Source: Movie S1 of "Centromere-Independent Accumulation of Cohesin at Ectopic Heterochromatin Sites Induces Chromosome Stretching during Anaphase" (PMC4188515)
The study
The authors use Drosophila melanogaster strains with normal or rearranged chromosomes to ask what determines where cohesin, the ring complex that holds sister chromatids together, sits on chromosomes, and whether its position matters for chromosome segregation in larval brain neuroblasts.

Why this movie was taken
It is the wild-type description of cohesin over time in a dividing third-instar larval neuroblast. The cell expresses Rad21-EGFP (the kleisin subunit of cohesin; green) and the histone H2AvD-mRFP1 (chromatin; red). Left panel: merge of both. Right panel: Rad21-EGFP alone in grey. Other, smaller labelled cells and red bodies lie around the large central cell; the paper does not identify them. Live imaging, probably by spinning disk confocal with a 60x objective on a gently squashed brain, as for the matching figure. No clock or scale bar is visible in the frames seen, and the frame interval is not stated; the file has 47 frames.

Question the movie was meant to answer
Where is cohesin relative to chromatin at different times in the cell cycle, and does its amount or distribution change?

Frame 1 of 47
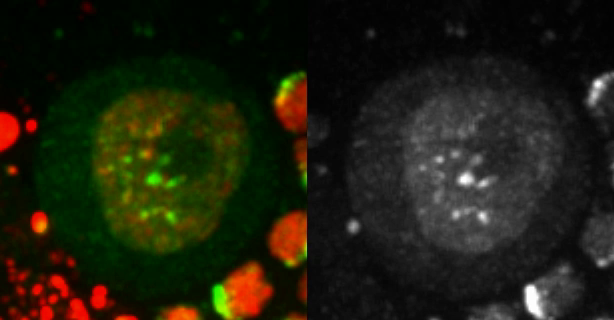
A larval neuroblast, a large neural stem cell that divides repeatedly, is in interphase or at most at the very start of prophase. Its H2AvD-marked chromatin is spread through a big rounded nucleus with only a fine mottle and no separate chromosomes, and it leaves a hollow that is probably the nucleolus. The nuclear boundary still holds: Rad21-EGFP is higher in the nucleus than in the surrounding cytoplasm, where a fainter pool fills the cell.

Rad21 is the kleisin that closes the cohesin ring. From other work, cohesin loads onto chromosomes before replication, links sister chromatids during S phase, and holds them until separase cuts the kleisin at anaphase; much arm cohesin can leave earlier, while pericentromeric cohesin is protected. The movie asks where this pool sits as the cell divides.

Here Rad21 is already uneven. A diffuse nuclear signal, which could be free or chromatin-bound, surrounds several bright foci, some beside the nucleolar hollow, where H2AvD is not correspondingly strong. These are probably pericentromeric heterochromatin, though no centromere marker confirms it. Smaller neighbouring nuclei carry Rad21 in a cap on one side, consistent with clustered centromeres. Whether the neuroblast has replicated its DNA cannot be told from this frame.

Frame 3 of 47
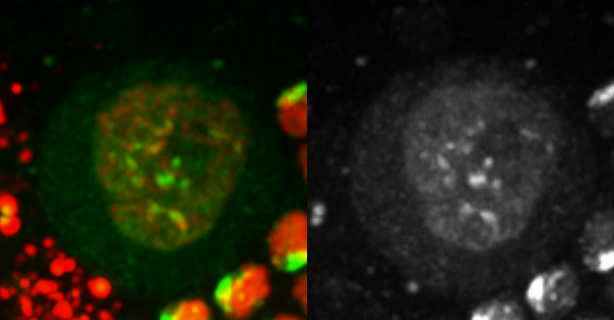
The neuroblast is probably entering prophase, with chromatin starting to condense inside a nucleus that is still closed. The fine H2AvD mottle has become slightly coarser, and short curved strands now show near the nucleolar hollow and along the nuclear rim. Rad21-EGFP follows several of these strands, so part of the nuclear cohesin appears to be on chromatin and becomes visible as threads when the fibre compacts. The change is small, and a shift in focal plane could contribute.

The bright Rad21 foci persist but change form: the one beside the nucleolus looks branched, then resolves into separate spots, while the lower pair becomes a short bent rod. This fits cohesin-rich, probably pericentromeric blocks moving or compacting, seen in changing optical section. Their slightly lower peak brightness is therefore not evidence of cohesin release.

Rad21 remains higher in the nucleus than in the cytoplasm, with a sharp boundary, so the nuclear envelope has not yet become permeable to this pool.

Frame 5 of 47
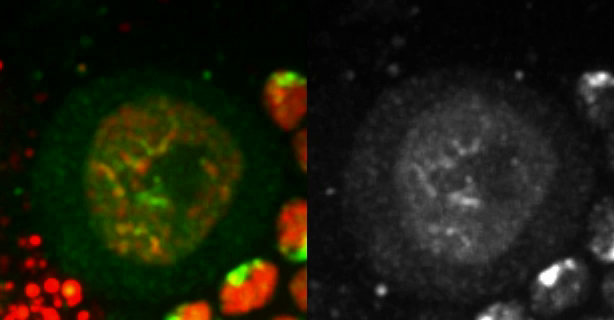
Condensation is advancing, which strengthens the prophase reading. The H2AvD-marked chromatin has gathered into longer, thicker wavy strands along the nuclear rim and around the nucleolar hollow, with darker nucleoplasm between them. Condensin probably drives this compaction, though it is not labelled here. Rad21-EGFP traces several strands as thin, kinked threads, so cohesin remains along chromosome arms while they compact. The threads could look clearer simply because bound cohesin is packed closer, so they do not show new loading.

The brightest Rad21 body, beside the nucleolus, has become a short bar that persists over successive frames, still with little H2AvD. In flies, rDNA lies within the pericentric heterochromatin of the X and Y, so this position suits a pericentromeric block, but does not prove it. The lower Rad21 rod now appears as a broken chain, perhaps through a change in focal plane.

The diffuse nuclear Rad21 pool stays sharply bounded and above the cytoplasmic level, so the nucleus still retains it.

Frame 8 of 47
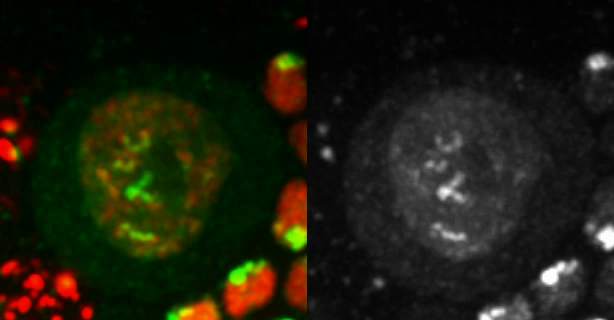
The neuroblast remains in prophase, and its cohesin now stands out more as a few compact, bright blocks than as long threads. The Rad21-EGFP body beside the nucleolus is brighter and clearly forked, still with little H2AvD, and the lower broken chain has joined into a continuous short rod. This is probably pericentromeric chromatin compacting and bringing bound cohesin closer together, although added cohesin cannot be excluded.

The arms have not yet given up their cohesin. One strand near the nuclear rim shows less Rad21 than just before, but across the nucleus the H2AvD-rich strands carry nearly as much Rad21 relative to H2AvD as in the last note, so that single change is more likely optical section than release. The nucleolar body alternates between bar and fork, so the bar noted earlier was probably one view of a branched structure.

H2AvD strands are no clearer than before, so condensation has not visibly advanced. The diffuse Rad21 pool stays confined to the nucleus at about twice the cytoplasmic level.

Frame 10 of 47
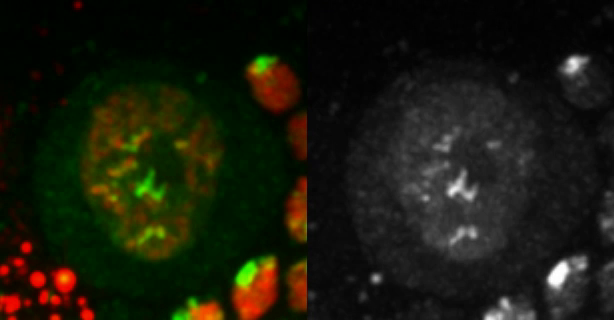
The neuroblast appears to be moving into later prophase: its chromatin is condensing further while the nucleus stays closed. H2AvD now marks shorter, thicker rods beside the nucleolar hollow and along the rim, and the nuclear outline has narrowed and tapers toward one end. In other fly cells, microtubules from the separating centrosomes can deform the envelope at this stage, but a change in optical section could give the same outline here.

The envelope shows no sign of leaking. The diffuse Rad21 pool is still about twice as bright as the cytoplasm and its edge is as steep as in the last note; nucleus and cytoplasm have dimmed together, which fits bleaching or focus better than escape of the pool.

Cohesin remains on chromatin, along arms as well as in the blocks. The nucleolar body stays bright and branched, the lower rod bends into an arch, and another Rad21 focus persists across the nucleolus. Rad21 spots also show among the rim strands again, and the strands keep as much Rad21 relative to H2AvD as at any time so far, so arm cohesin is still in place.

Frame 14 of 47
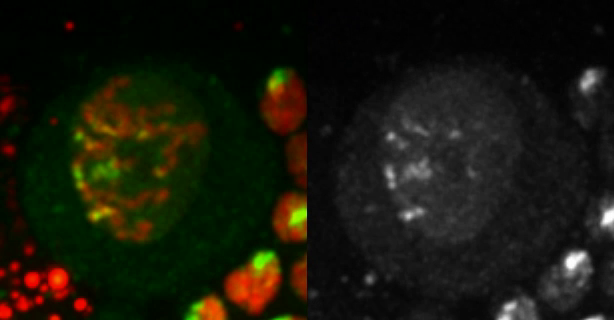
The neuroblast is now in late prophase, with its chromatin resolved into individual condensed chromosomes that are losing Rad21 from their arms. H2AvD marks thick, wavy strands crossing the nucleus, with clear nucleoplasm between them and a chromatin-poor zone along one side. As these strands brightened, their Rad21-EGFP, relative to H2AvD, fell to less than half, while the bright blocks stayed. Bleaching or focus would dim both, so arm cohesin is probably being released; in other cells Wapl and mitotic kinases do this in prophase without cutting the kleisin (PMC11535040).

The brightest Rad21 blocks now lie mainly along the opposite edge, where several strands end, while the strands running inward carry little Rad21. This fits a Rabl-like arrangement, known from other fly cells, with pericentromeres grouped at one side and arms trailing away. The lower block shifted to that edge over the interval, through nuclear rotation, chromosome movement or a changing optical section.

The nucleolar Rad21 body has become dimmer and more diffuse, perhaps because its chromatin is loosening from a dissolving nucleolus or leaving focus; cohesin loss there is not established.

Diffuse Rad21 still fills a smooth oval at nearly twice the cytoplasmic level, even beyond the chromosomes, so the boundary holds.

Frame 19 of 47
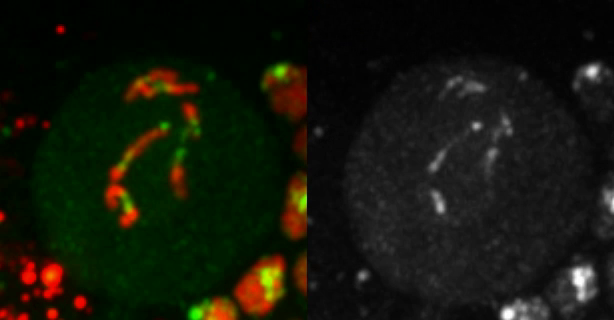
The neuroblast has passed from prophase into prometaphase, and its envelope became permeable in two visible steps. One frame before this, a faint unbound H2AvD haze had gone from the nucleoplasm while diffuse Rad21-EGFP still filled the nucleus at about twice the cytoplasmic level. Rad21 then levelled across the cell within one frame, with the cytoplasm brightening. Small histones may escape before large cohesin complexes, as pores open gradually. The lost nuclear pool therefore mixed with the cytoplasm; it does not show cohesin leaving chromatin. In fly neuroblasts, envelope remnants persist around the spindle after this barrier is lost (PMC8491657), so full disassembly need not follow.

Arm cohesin had gone earlier: within two frames of the last note, Rad21 on the H2AvD-rich strands fell to a small remnant inside a still-closed nucleus. H2AvD now marks a few short, thick chromosomes, no longer grouped along one nuclear side and probably being captured by microtubules. Rad21 occupies restricted segments, several flanked by Rad21-poor arms, as expected for pericentromeric cohesin on metacentric autosomes.

The nucleolar Rad21 body condensed into a focus beside a chromosome end before becoming more drawn out, so its earlier dimming was not lasting cohesin loss. Its position suits X or Y heterochromatin, though neither is identified.

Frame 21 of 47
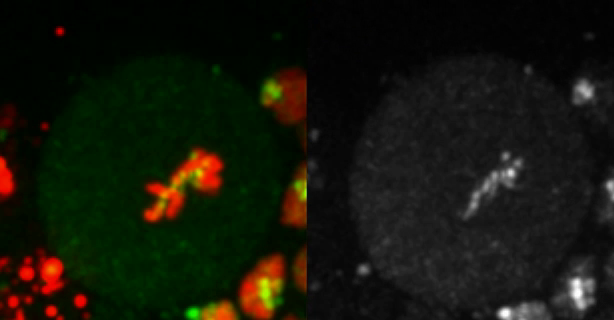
The neuroblast has gathered its chromosomes to the cell centre and is in late prometaphase or early metaphase. The scattered H2AvD-marked chromosomes first drew into a bent chain, then within one more frame packed into a short, oblique plate. Such rapid directed movement probably reflects kinetochore capture and congression by spindle microtubules, although the spindle is unlabelled; its axis should run roughly across the plate.

Rad21-EGFP now forms a narrow, beaded line along the middle of the plate, while H2AvD-rich arms project to the sides with little Rad21. This strengthens the pericentromeric reading: centromeric regions align at the equator and arms hang outward. Cohesin retained there would hold sisters together against opposing pulls, allowing tension to build. The upper end remains uneven, with Rad21 foci off the line, so alignment may be incomplete.

No chromatin has split toward the poles, so anaphase has not begun. The summed Rad21 on the chromosomes shows no clear net fall over the interval, so congression proceeds without a visible loss of the retained cohesin, although some leaves focus as chromosomes move.

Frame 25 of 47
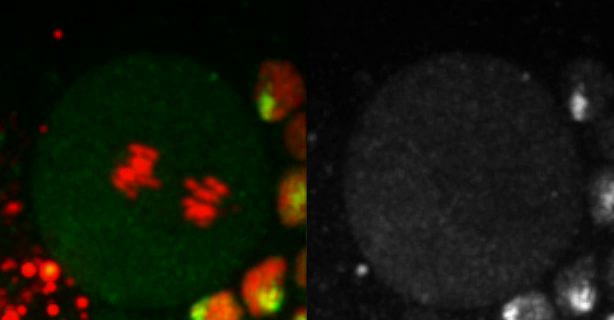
The neuroblast has gone from metaphase into anaphase, losing its remaining visible chromosomal cohesin just before the sisters part. The Rad21-EGFP foci first drew into a straighter line as the plate tightened, so alignment improved while cohesin was still held. Rad21 then faded sharply within one frame on a plate that was still unsplit, and by the next frame two H2AvD-marked sets stand well apart with no detectable Rad21.

H2AvD stayed strong as Rad21 dimmed, and neighbouring nuclei kept their bright Rad21, so defocus or bleaching is an unlikely cause. This order fits the known pathway: once the checkpoint is satisfied, APC/C destroys securin and separase cuts the kleisin, though none of these is labelled. Spindle forces then pull the freed sisters apart, with arms strung out along the separation axis.

The cytoplasmic Rad21 haze persists without an obvious rise; released fragments could be diluted or degraded. The cell is still round, with no furrow.

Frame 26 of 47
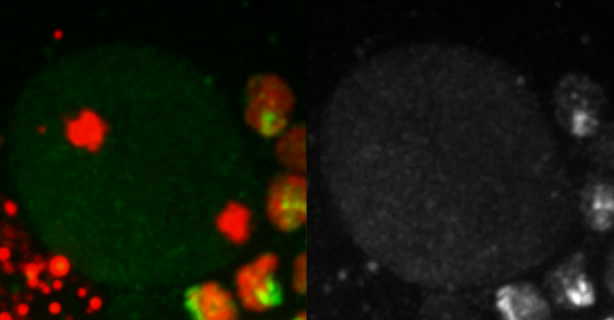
The neuroblast has moved rapidly into late anaphase, pulling its sister chromatids almost to opposite ends of the cell. The gap between the H2AvD-marked sets has more than doubled in one frame, and the cell has lengthened slightly along the same axis. Spindle elongation therefore probably adds to kinetochore pulling, though microtubules are not labelled.

The trailing arms have been drawn into two compact, lobed masses, with no visible chromatin bridge or lagging chromosome between them. Cohesion was thus resolved along whole chromosomes, as far as this resolution shows.

Neither mass carries detectable Rad21-EGFP, while the cytoplasmic haze persists and neighbouring nuclei stay bright. Cohesin has not visibly reloaded, and no nucleus is yet concentrating the free pool.

One set lies much nearer the cortex, on the side facing most of the small cells. This hints at the asymmetric division known in neuroblasts, with the future ganglion mother cell probably there, but no furrow has formed and no polarity marker confirms it.

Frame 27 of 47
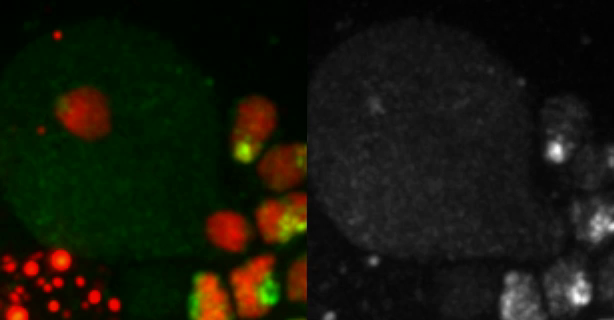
The neuroblast has entered telophase and is dividing unequally. Its outline now bends inward on one side and tapers into a small bulge around the cortical chromatin set, so a furrow is probably closing there, driven by an actomyosin ring that is not labelled. This strengthens the reading of that side as the future ganglion mother cell, with most cytoplasm staying in the self-renewing neuroblast.

Both H2AvD masses have swollen, smoothed and dimmed, as expected if chromatin decondenses while envelopes reform. The neuroblast's set is already larger than its sister.

A faint Rad21-EGFP patch now sits on the poleward edge of the neuroblast's set, the side where centromeres lead in anaphase. This is the first hint of cohesin returning to chromatin, probably near centromeres; the sister set shows none clearly. Diffuse Rad21 is not yet enriched in either nucleus, so bulk import is not evident. Neighbouring nuclei also shifted, so refocusing may contribute to the abrupt change.

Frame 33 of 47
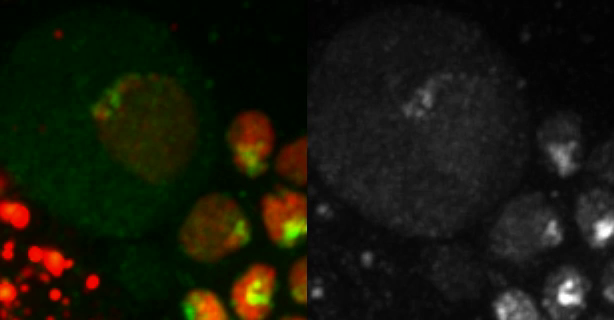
The neuroblast has finished its unequal division, and both daughters are rebuilding interphase nuclei and putting cohesin back on chromatin. The furrow narrowed to a neck one frame after the last note, and by the next the small daughter, presumably a ganglion mother cell, was a separate body while the neuroblast rounded up.

Both nuclei swelled quickly and then more slowly, with H2AvD thinning as chromatin decondensed. The neuroblast's reached more than 2.5 times its sister's section area. In fly neuroblasts this difference comes from asymmetric envelope sealing and then growth limited by the membrane each daughter can reach (PMC8491657).

The faint Rad21-EGFP patch persisted and strengthened into a cluster of foci, so it was not a refocusing artefact. A cap followed in the daughter a few frames later. The neuroblast's lies directly away from the sibling and the daughter's on its outer flank, near the division axis, where centromeres led in anaphase. Cohesin is thus probably reloading first on pericentromeric chromatin in a Rabl arrangement, from uncleaved or new Rad21.

Diffuse Rad21 also returned to both nuclei, so import has resumed. The neuroblast's rose above its cytoplasm within two or three frames and levelled at about 1.4 times it; the daughter's rose in step but stands at roughly twice its surroundings.

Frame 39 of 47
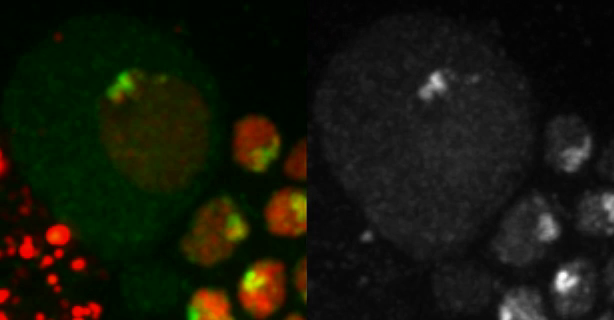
The neuroblast is in early interphase, concentrating cohesin at one pole of its nucleus while the rest of its chromatin shows little. The scattered Rad21-EGFP foci brightened step by step into a beaded band along the rim, then drew into a compact, lobed cluster with a few weaker spots beside it, their summed signal roughly doubling. Neighbouring nuclei did not brighten overall, so this probably reflects continued loading, in other cells driven by the Nipped-B (Scc2) loader. Clustering of the foci or a shift in focal plane could add to their brightness.

The neuroblast nucleus keeps growing, its section widening by about a quarter since the last note, while the diffuse Rad21 in it stays level, slightly above the cytoplasm and well short of the contrast before mitosis. A constant concentration in a growing nucleus implies that import continues, with enlargement diluting what enters. H2AvD stays thin and even; replication cannot be judged.

The daughter's nucleus instead shrinks slightly, and its cap strengthens but moves round to the side of the nucleus, no longer facing away from the neuroblast. The neuroblast's cluster keeps its pole, so the probable Rabl arrangement persists more clearly there; the daughter nucleus may be rotating.

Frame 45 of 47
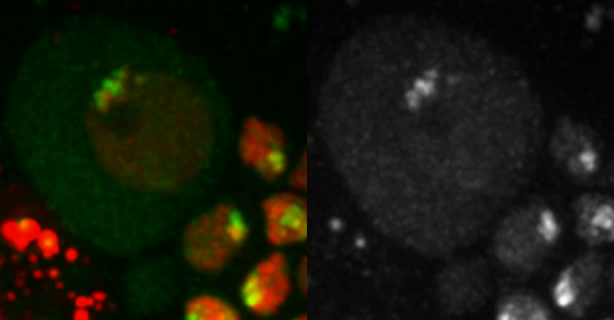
The neuroblast is rebuilding its interphase nucleus, and its nucleolus has probably begun to reappear. A hollow low in H2AvD, and slightly low in Rad21-EGFP, opens just inside the cohesin-rich pole soon after the last note, widens over the following frames and stays there, becoming distinct by now. In other fly cells the nucleolus reforms on rDNA within X or Y pericentric heterochromatin, so its place beside the Rad21 cluster strengthens the pericentromeric reading and restores the neighbourhood seen before mitosis. No nucleolar marker confirms it, and a shift in focal plane could help expose it.

The Rad21 cluster has spread into a lumpy band along the rim with little gain in summed signal, so the fast phase of visible accumulation has slowed. The nucleus still enlarges, its section by nearly a fifth, while its diffuse Rad21 holds level and now barely exceeds the cytoplasm, which has brightened slightly. The pre-mitotic nuclear enrichment has not been recovered.

The daughter keeps its compact cap, now on the flank of its nucleus, about at right angles to the direction of the neuroblast.

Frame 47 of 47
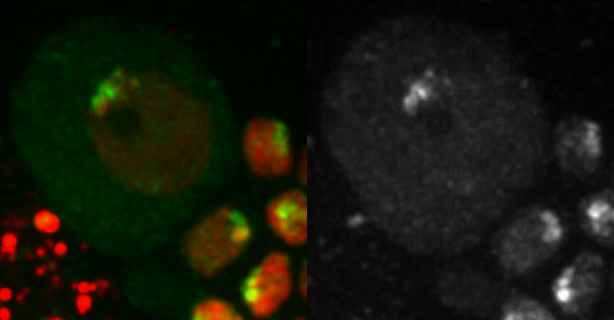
The neuroblast stays in early interphase and changes little, except that its probable nucleolus enlarges. The hollow beside the cohesin cluster is now rounder, darker in H2AvD and about 40% larger in section than in the last note, and it stays low in Rad21-EGFP. Its steady persistence and growth make a passing focal shift a less likely explanation, and fit a nucleolus assembling as rDNA transcription restarts, although no nucleolar marker shows this.

Rad21 stays in one lobed cluster at the nuclear pole, with almost the same extent and brightness as in the last note, so visible loading has levelled off. Diffuse Rad21 still nearly matches the cytoplasm, so the movie ends before the neuroblast regains its pre-mitotic nuclear pool. Whether that needs more import, new synthesis or progress toward S phase cannot be told.

The daughter keeps its cap on the flank of its nucleus, now slightly two-lobed, and its diffuse nuclear Rad21 stays higher than the neuroblast's. Both cells thus end with visible cohesin concentrated in probable pericentromeric chromatin, the region that also held it until anaphase.

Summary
Cohesin holds sister chromatids together until cleavage lets the spindle separate them. In frames 1–11 the neuroblast's chromatin condensed inside a closed nucleus; Rad21 formed a diffuse nuclear pool, threads on strands and bright, probably pericentromeric blocks. In frames 12–16 Rad21 fell on the H2AvD-rich arms while the blocks stayed, before the envelope opened. Unbound H2AvD left the nucleus at frame 18 and the Rad21 pool mixed with the cytoplasm at frame 19. By frame 21 the retained Rad21 formed a beaded line along the plate, as expected if cohesin resists spindle pulling. At frame 24 it faded sharply on the unsplit plate, probably through separase, and by frame 25 the sisters had parted. At frame 27 the cell was dividing unequally and a faint Rad21 patch had returned to the neuroblast chromatin. By frame 33 both daughters carried Rad21 caps on their outer sides; the daughter's later moved to the flank of its nucleus. The neuroblast's cluster strengthened until about frame 40 and then levelled off while its nucleus and probable nucleolus grew. The frame interval is unknown, so durations cannot be given.

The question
The movie answers this clearly for visible distribution and partly for amount. Cohesin's position changes through the cycle: diffuse nuclear signal plus foci (frame 1), threads and blocks (frame 10), restricted segments within chromosomes (frames 16–23), no detectable chromosomal signal in anaphase (frames 25–26), then return at one nuclear pole (frames 27–47). Visible bound Rad21 falls in two stages. On the arms, relative to H2AvD, it drops at least fivefold in late prophase, and the pericentromeric remainder goes at anaphase onset after no clear net change through congression. In this study's Wapl-mutant movie Rad21 still covers nearly 90% of the prometaphase and metaphase chromatin, against about half or less here, which fits Wapl-dependent arm release. Compaction, crowding and focus limit exact amounts, pericentromeric identity is inferred without a centromere marker, sparse arm cohesin could be missed, and one cell cannot show what determines position or whether it matters.

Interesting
1. Rad21 returns to chromatin by frame 27, before nuclear enrichment appears at frames 29–30. The neuroblast's diffuse pool then holds level at about 1.4 times the cytoplasm, falling to near equality by frame 47 as the nucleus grows and the cytoplasm brightens. Two other wild-type neuroblasts in a companion movie also regain polar foci over a dim nucleus, whereas Nipped-B is strongly nuclear one frame after late anaphase in another. The loader may therefore be ready while cohesin is scarce. Timing is fairly sure, mechanism unsure. Test with a centromere marker, photoconvertible Rad21 and Nipped-B depletion.

2. The small daughter's nucleus holds more diffuse Rad21 relative to its surroundings than the neuroblast's does, from about frame 31 to the end. Its smaller nucleus may concentrate the same import, or chromatin binding or cell-cycle timing may differ. The difference is fairly sure, its cause is not. Test by whole-volume quantification, FRAP, and PCNA to mark S phase in both.

3. Unbound H2AvD leaves the nucleus one frame before diffuse Rad21. The envelope may open gradually, passing small proteins before large complexes. Confidence is moderate, from one cell. Test with inert proteins of graded size.

4. A Rad21-rich, H2AvD-poor body borders the nucleolar hollow before mitosis, and a hollow reopens beside the Rad21 cluster afterwards. Cohesin may be enriched on heterochromatin near rDNA. The association is fairly sure, a functional role is a guess. Test with fibrillarin and rDNA labels, then acute Rad21 cleavage during nucleolar reassembly.

